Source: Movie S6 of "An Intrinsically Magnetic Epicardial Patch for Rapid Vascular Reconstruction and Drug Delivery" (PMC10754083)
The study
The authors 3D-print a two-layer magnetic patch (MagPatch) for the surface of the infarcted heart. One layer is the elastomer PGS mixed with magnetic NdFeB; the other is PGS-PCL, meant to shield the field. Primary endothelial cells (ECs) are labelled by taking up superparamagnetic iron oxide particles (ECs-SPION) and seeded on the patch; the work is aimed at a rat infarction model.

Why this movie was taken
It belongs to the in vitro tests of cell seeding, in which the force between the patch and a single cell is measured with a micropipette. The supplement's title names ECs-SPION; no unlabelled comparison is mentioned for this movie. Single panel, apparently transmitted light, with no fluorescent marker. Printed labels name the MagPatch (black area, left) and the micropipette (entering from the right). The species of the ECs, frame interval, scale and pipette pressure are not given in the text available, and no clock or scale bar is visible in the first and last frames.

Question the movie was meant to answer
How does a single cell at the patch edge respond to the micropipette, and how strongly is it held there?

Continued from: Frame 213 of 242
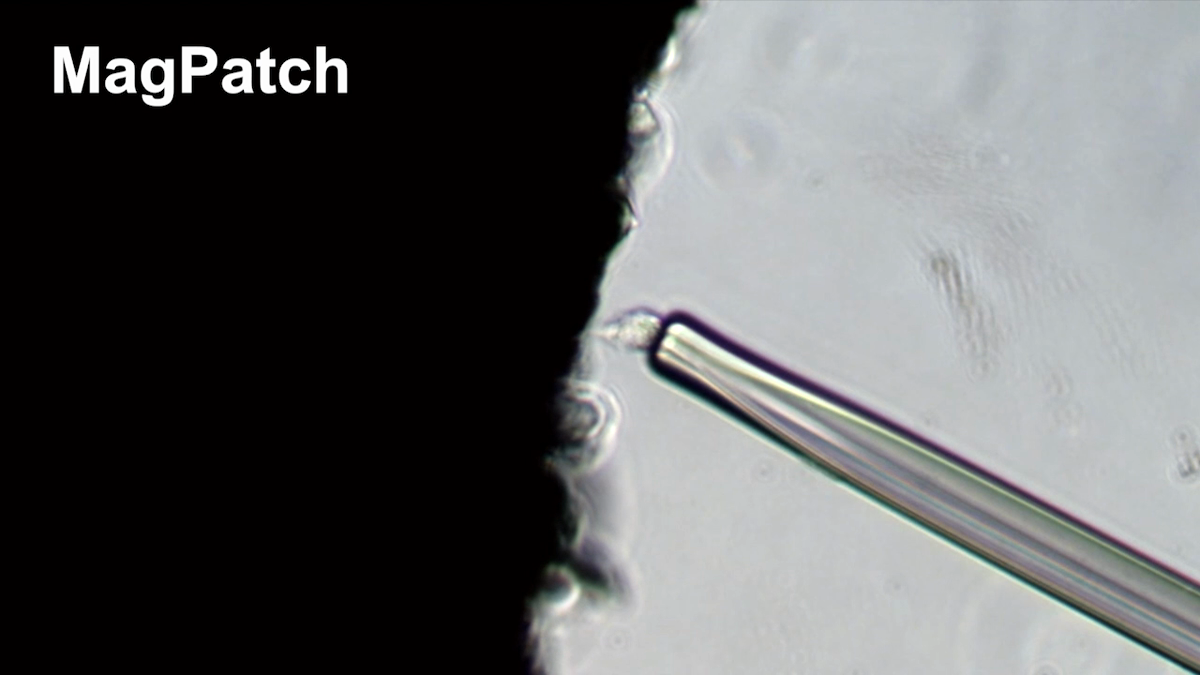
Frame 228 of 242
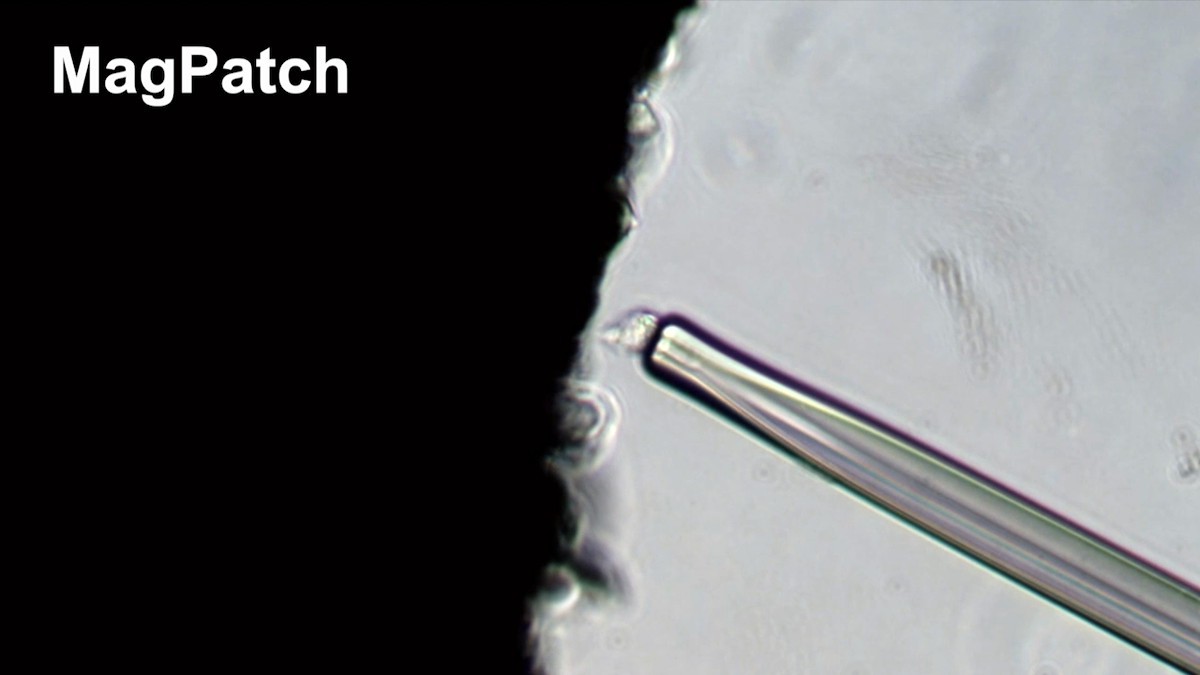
The endothelial cell slips from the glass, recoils part of the way toward the patch, and is then caught again. As the pipette backs off by roughly a quarter of the cell's width, the body does not follow. Its rounded free end is uncovered, with at most a narrow contact left at the mouth. Body and taper then shift toward the patch, in all by about an eighth to a fifth of the cell's width, quickly at first and then more slowly. The patch hold has therefore outlasted the grip at the mouth, so the pull up to here sets only a lower limit on it.

The recoil is what an anchored, stretched cell should do once the load drops: cortex and membrane shorten elastically, and the slower part suggests viscous relaxation. A magnetic pull on iron-loaded vesicles could add to it. The cell does not return to its original seat, so part of the deformation persists or the residual contact restrains it.

The pipette then advances farther than it had retreated. When it meets the cell, body and taper jump outward toward the approaching glass, which pushing cannot explain, so suction or sticking has probably renewed the grip. A change of height in the same step could exaggerate the jump. After it, only a faint strand links the taper to the patch edge.

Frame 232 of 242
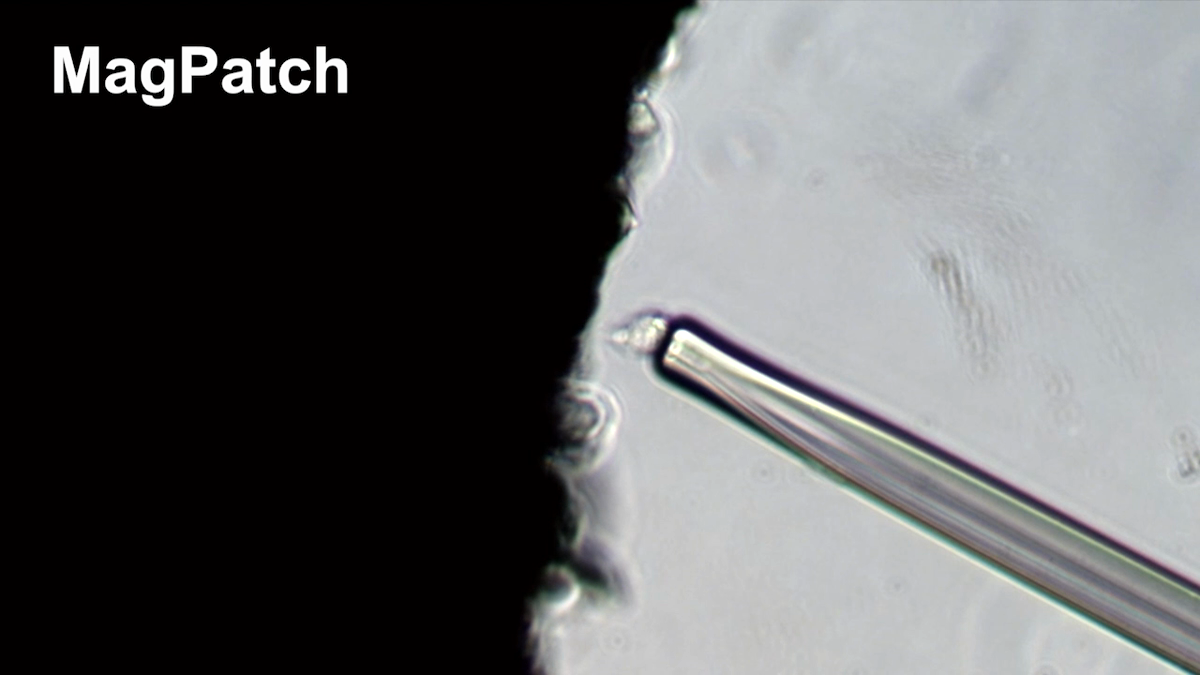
The endothelial cell's hold on the patch now appears to be giving way, while its renewed contact with the glass carries the pull. The pipette backs off by about a quarter of the cell's length, first in one clear step and then by a slow creep, and the granular body follows most of the way. The tip of the pale taper moves outward too, and the faint strand between it and the patch edge fades almost to nothing.

If the base were still firmly pinned, the taper should lengthen; instead the cell travels nearly as one piece. The last adhesions have therefore probably peeled off, or only a membrane tether too thin to resolve remains. The patch hold that outlasted the previous grip does not outlast this one, perhaps because the earlier pull had already weakened it or because the glass now grips better. The pointed shape persists, probably because cortex and membrane relax slowly. The cell does not drift back, so any remaining magnetic pull is weaker than the grip at the mouth.

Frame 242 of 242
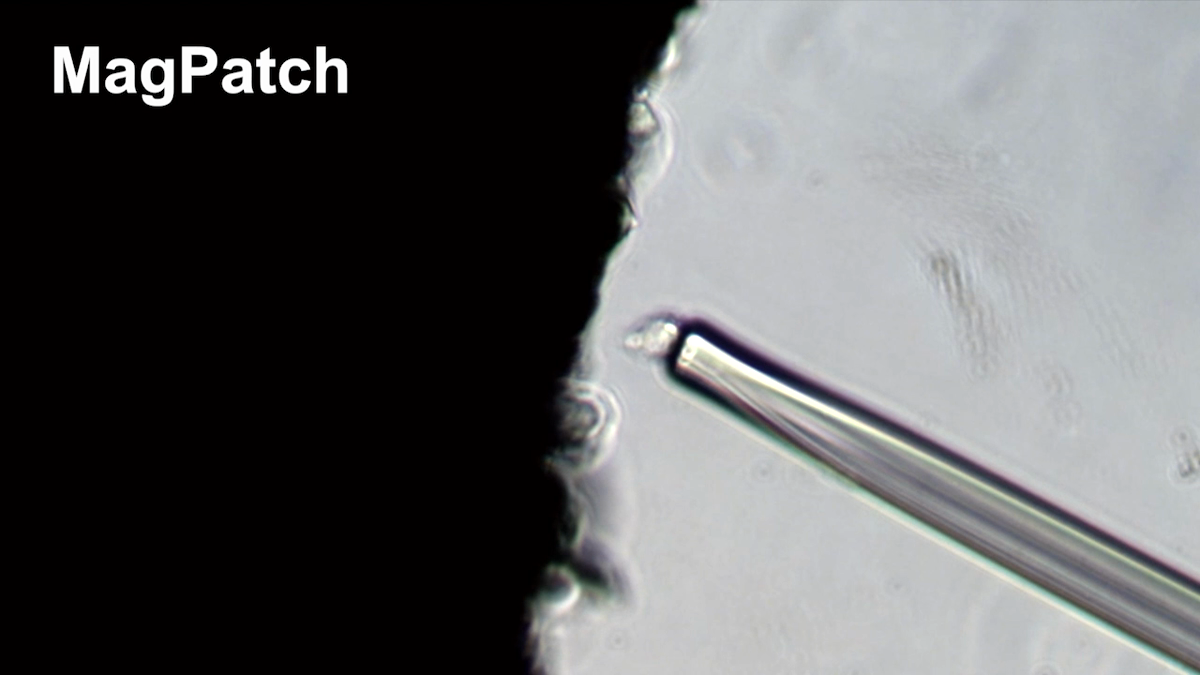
The endothelial cell now looks detached from the patch and carried by the pipette, which strengthens the last reading that its base had let go. The mouth creeps back only slightly at first, then takes a clearer final step, in all about a quarter of the cell's length. The granular body follows and the clear strip beside the patch roughly doubles. The taper blunts into a small rounded lobe against the body instead of lengthening, as expected if cortical tension and membrane recoil pull in a freed, stretched base. A tether too thin to resolve could still remain, and a tilt of the cell could add to the shortening.

The cell stays at one side of the mouth with no visible tongue in the lumen, so weak suction or sticking to the rim probably holds it. Over the movie, the patch hold resisted enough to deform the cell and outlasted the grip at the mouth when the cell slipped, then failed. Without pressure or an unlabelled cell pulled in the same way, its force and magnetic share stay unknown.

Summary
An endothelial cell on the patch can be held in two ways: field gradients pull on its iron-loaded vesicles, and integrin contacts link its actin cortex to the surface. The pipette opposes both, probably by weak suction or sticking. Frames 46 to 81 are one held picture and report nothing about the cell. From 83 to 122 the mouth taps the cell, which is compressed by less than a tenth of its width and springs back over a nearly fixed base. Around 131 it is drawn out slightly, then slips from the glass and recoils by 135. Between 147 and 183 its free side follows the retreats more than its base does, so the cell strains between glass and patch. At 207 to 213 the body lengthens and a pale taper still reaches the patch, so the cortex yields while a small anchored region resists. At 214 the grip at the mouth slips and the body recoils partly toward the patch; at 224 the returning mouth catches it again. By 232 the strand between taper and patch has almost faded, and at 242 the cell travels with the pipette, its taper blunted, across a clear strip. That fits release and partial recoil, although an unresolved tether could remain. Changes in pipette height make exact shapes and contacts uncertain.

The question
The movie answers this partly. It shows the response fairly clearly: the cell compresses and rebounds (83 to 122), strains over a held base (147 to 183), deforms into a taper (207 to 213), recoils when the glass loses it (214 to 223), and then appears to come off largely as one piece (229 to 242). The strength of the hold is shown only qualitatively. It was enough to deform the cell and to outlast two grips at the mouth, a light one (133 to 135) and a stronger one (214), but it failed on a later pull. That the hold includes a magnetic part is made likely by the paper's Supplemental Movie 5, where rounded labelled cells line the MagPatch edge and build up along it, while only scattered unlabelled cells sit at the edge. That comparison tests capture, not force. In published micropipette assays, force is calculated from the critical suction pressure and the pipette's inner radius (PMC6007310). Without these, and without an unlabelled cell pulled in the same way, neither the force nor its magnetic share can be given here.

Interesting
First, the stretched cell keeps its granules in the body while a pale, granule-poor taper faces the patch (213). If the granules hold iron, the last hold may be local adhesion, even if magnetic pull brought the cell to the edge. My confidence is low, since the granules are unidentified and the focus changes. Fluorescent SPION with an actin or paxillin reporter, plus unlabelled cells, an unmagnetised patch and integrin blocking, would test this.

Second, after the slip at 214 the body recoils toward the patch by about an eighth to a fifth of its width, quickly and then slowly, without returning to its seat. A viscoelastic cortex anchored at the base explains this, but a magnetic pull would act in the same direction. My confidence in the recoil is moderate, and in its cause low. Timed, calibrated release on magnetised and unmagnetised patches, with and without latrunculin or blebbistatin, would separate these.

Third, the cell leaves no obvious material on the edge (233 to 242). The contacts may have peeled at the surface rather than tearing the membrane. My confidence is low, because thin remnants or tethers would be invisible here. A membrane dye, integrin staining of the patch and a viability dye would show remnants or damage.

